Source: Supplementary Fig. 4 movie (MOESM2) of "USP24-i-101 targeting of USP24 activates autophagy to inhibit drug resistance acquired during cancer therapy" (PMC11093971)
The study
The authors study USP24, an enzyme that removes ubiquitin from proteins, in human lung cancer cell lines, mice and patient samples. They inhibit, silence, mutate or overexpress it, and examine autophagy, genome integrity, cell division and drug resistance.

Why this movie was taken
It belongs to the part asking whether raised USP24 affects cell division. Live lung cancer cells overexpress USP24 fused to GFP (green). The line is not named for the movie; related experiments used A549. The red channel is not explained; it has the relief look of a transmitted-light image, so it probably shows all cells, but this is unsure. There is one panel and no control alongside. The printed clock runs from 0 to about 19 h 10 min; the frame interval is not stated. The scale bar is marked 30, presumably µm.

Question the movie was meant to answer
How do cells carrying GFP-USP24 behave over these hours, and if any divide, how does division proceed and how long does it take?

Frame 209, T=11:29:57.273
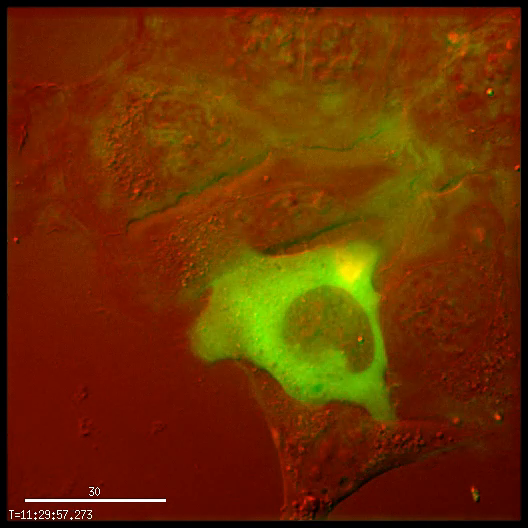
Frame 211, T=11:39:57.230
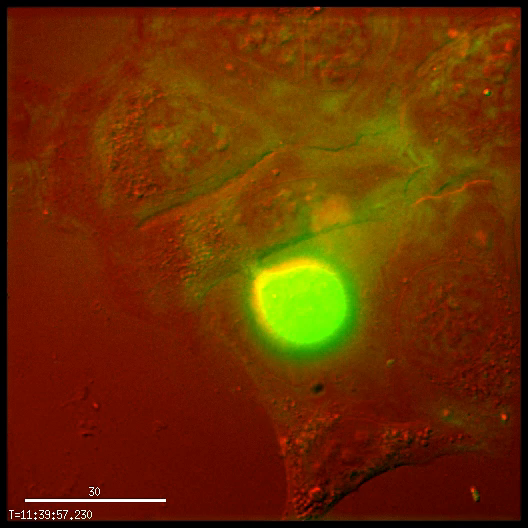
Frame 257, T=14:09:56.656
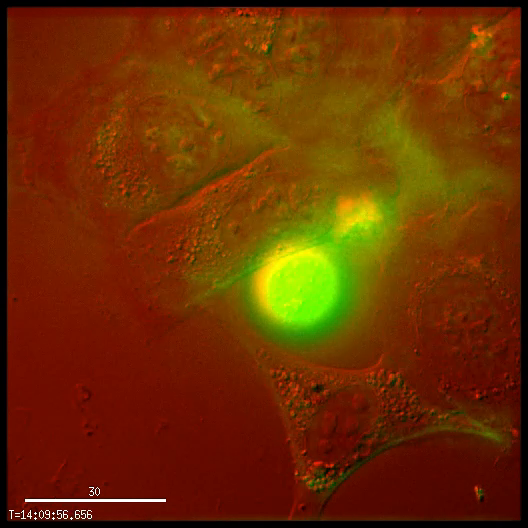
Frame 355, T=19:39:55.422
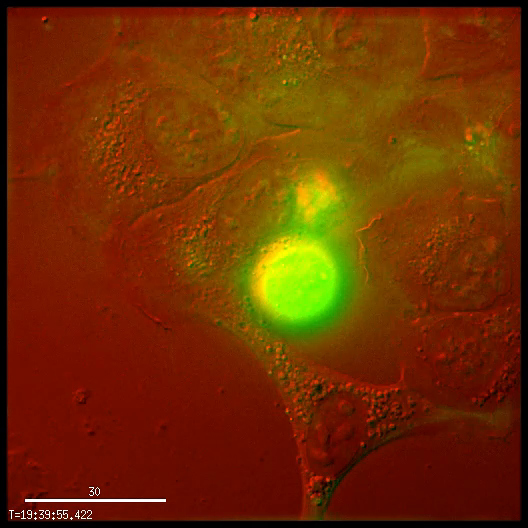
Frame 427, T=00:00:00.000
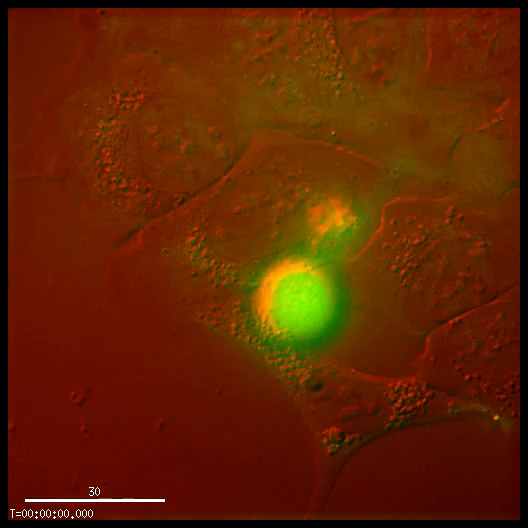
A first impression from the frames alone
About 12 h of rounded, probably mitotic arrest, followed by survival. Seen: the cell rounds between 11:30 and 11:40. It stays a smooth ball without furrowing until the first recording ends, and for 10 min of the second. It then breaks into lobes and respreads. Two GFP-poor neighbours go from rounding to cleavage in about 40-50 and about 70 min. Known: human cells held in mitosis usually die or slip out, and stabilised securin or cyclin B, or an active spindle checkpoint, can hold them. Inference: high USP24 may keep APC/C substrates from being degraded, or may cause a spindle defect that the checkpoint senses. The late exit would mean the block leaks. Chromosomes are unlabelled, and there is one cell without a GFP-only control.

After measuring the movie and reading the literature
Twelve-hour mitotic arrest ends in lopsided division
In this movie the one cell with high GFP-USP24 stays a ball for about 12 hours, while three neighbours each divide in roughly 40-80 minutes, then blebs and splits into one daughter with a large nucleus and one with apparently only small nucleus-like bodies that later dies; the long arrest and unequal segregation are what the authors themselves report from this movie.

What is missing comes first: there is one arrested cell, no DNA label, and no GFP-only or catalytically dead movie, so the cause cannot be tested here.

The observation is real. The single bright GFP-USP24 cell is flat at 11:30 and a ball at 11:40. At 72 of 72 distinct time points in the first recording it remains near-circular, bright core 16.5 ± 0.3 µm, without a furrow. The clock then restarts, which could have hidden a long pause. It probably did not: surrounding cells match across the join better than over a typical 10-min step (0.44 against 0.34). The rounded period is therefore about 12 h. Three of three other dividing cells go from rounding to cleavage in roughly 40-80 min. That argues against failure of the whole culture, but they carry little or no GFP and so do not control for GFP load.

The ending needs correcting. The first reader saw one cell respread and survive. In fact the ball blebs violently, separates into two groups and becomes two cells of similar area. One has a large nucleus with several nucleoli. In the other I see no large nucleus, but about 4-6 round GFP-poor bodies up to 4-6 µm, one with a nucleolus-like grain. They are probably micronuclei, but the others lack a clear grain and all fade from view after frame 573-597, so vacuoles or a hidden nucleus remain possible. This daughter blebs and collapses about 16 h after exit; its sister lives to the end. Green becomes nuclear in the survivor by hand-placed boxes; an automatic check failed.

That the ball was mitotic is inferred from the division and the nuclear structures on exit. Mechanism is open. The securin idea is the authors' own: in 2016 they reported securin as a USP24 substrate and more metaphase cells with GFP-USP24. A checkpoint-sensed spindle defect or cohesion fatigue, or stress in the brightest cell, also fits. Late exit itself is ordinary: A549 cells held by a kinesin-5 inhibitor leave mitosis after 18.6 h on average and seldom die there.

Finally, the finding is in the source paper: GFP-USP24 'led to cell arrest at mitosis for more than 12 h and caused unequal segregation finally'. The legend reports the unequal segregation, and Fig. 4C and 4D plot GFP-controlled separation defects and G2/M arrest. What remains unreported, in the passages read, is the fate of two daughters of one cell.

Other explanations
These overlap, so the figures need not sum to 100%. 
1) Spindle or attachment defect held by the checkpoint, or cohesion fatigue re-arming it after a metaphase delay (about 30%). For: late, messy exit and unequal chromatin; extended metaphase arrest commonly scatters chromatids. Against: such cells in proTAME mostly arrest for hours and die. It can follow from the securin route. 
2) Phototoxicity, transfection or overload stress unrelated to USP24 activity (about 20-25%). For: the single brightest cell, long imaging, no GFP-only movie. Against: 3 of 3 neighbours divide promptly, but they carry little or no GFP, so they do not control for GFP load; population assays do have a GFP control. 
3) Non-mitotic rounding or dying cell (about 5-8%). For: GFP-USP24 H1299 cells round and die. Against: two respread cells with nuclei or nucleus-like bodies. 
4) Editing artefact or long hidden gap (about 5%). For: two clocks, repeated frames. Against: the join matches like a step of 10 min or less. 
5) The round bodies are vacuoles and the upper cell's nucleus is hidden or out of focus (about 30%). For: smooth dark discs, only one with a clear grain, and they disappear from view after frame 573-597. Against: the grain, and no large nucleus seen in any frame of the upper cell that I looked at.

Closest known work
Nearest: PMC11093971 (source, opened): same movie, same arrest and unequal segregation; left over are the neighbour timings and the fates of the two daughters, n = 1. 
PMC5454318 (opened): same group; securin is a USP24 substrate, GFP-USP24 raises securin, cyclin B1 and the share of cells in metaphase, and rounds and kills H1299 cells while GFP does not; no long arrest with late division in the passages read. 
PMC3006339 (opened): A549 held by a kinesin-5 inhibitor exit after 18.6 h on average and fewer than 10% die in mitosis, so late exit is ordinary for this line; differs in cause, and those cells slip rather than divide. 
PMC3492190 (opened): APC/C inhibition gives metaphase delay, cohesion fatigue and checkpoint arrest in HeLa. 
PMC3149067 (opened, only its reference list returned; abstract seen): extended metaphase arrest, including by non-degradable cyclin B, scatters chromatids. 
PMC8408266 (opened): the passage returned concerns USP24 and DNA repair, not mitosis.

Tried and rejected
A long hidden gap at the splice: rejected by the similarity test. Global-threshold segmentation of the ball: failed, replaced. Reading a chromosome plate from the ball: impossible while saturated, none clear at frames 427-431. A single slip-out survivor: rejected, two cells result. Automatic count of micronucleus-like bodies: unstable, and it also detects nucleoli in the sister, so it gives sizes only. Nuclear/cytoplasmic box at frame 209: misplaced, discarded. Automatic pre-mitotic nuclear area and ratio: failed on background, discarded. The dim-green cell as a low-dose USP24 control: not used, its signal may be autofluorescence or scattered light.

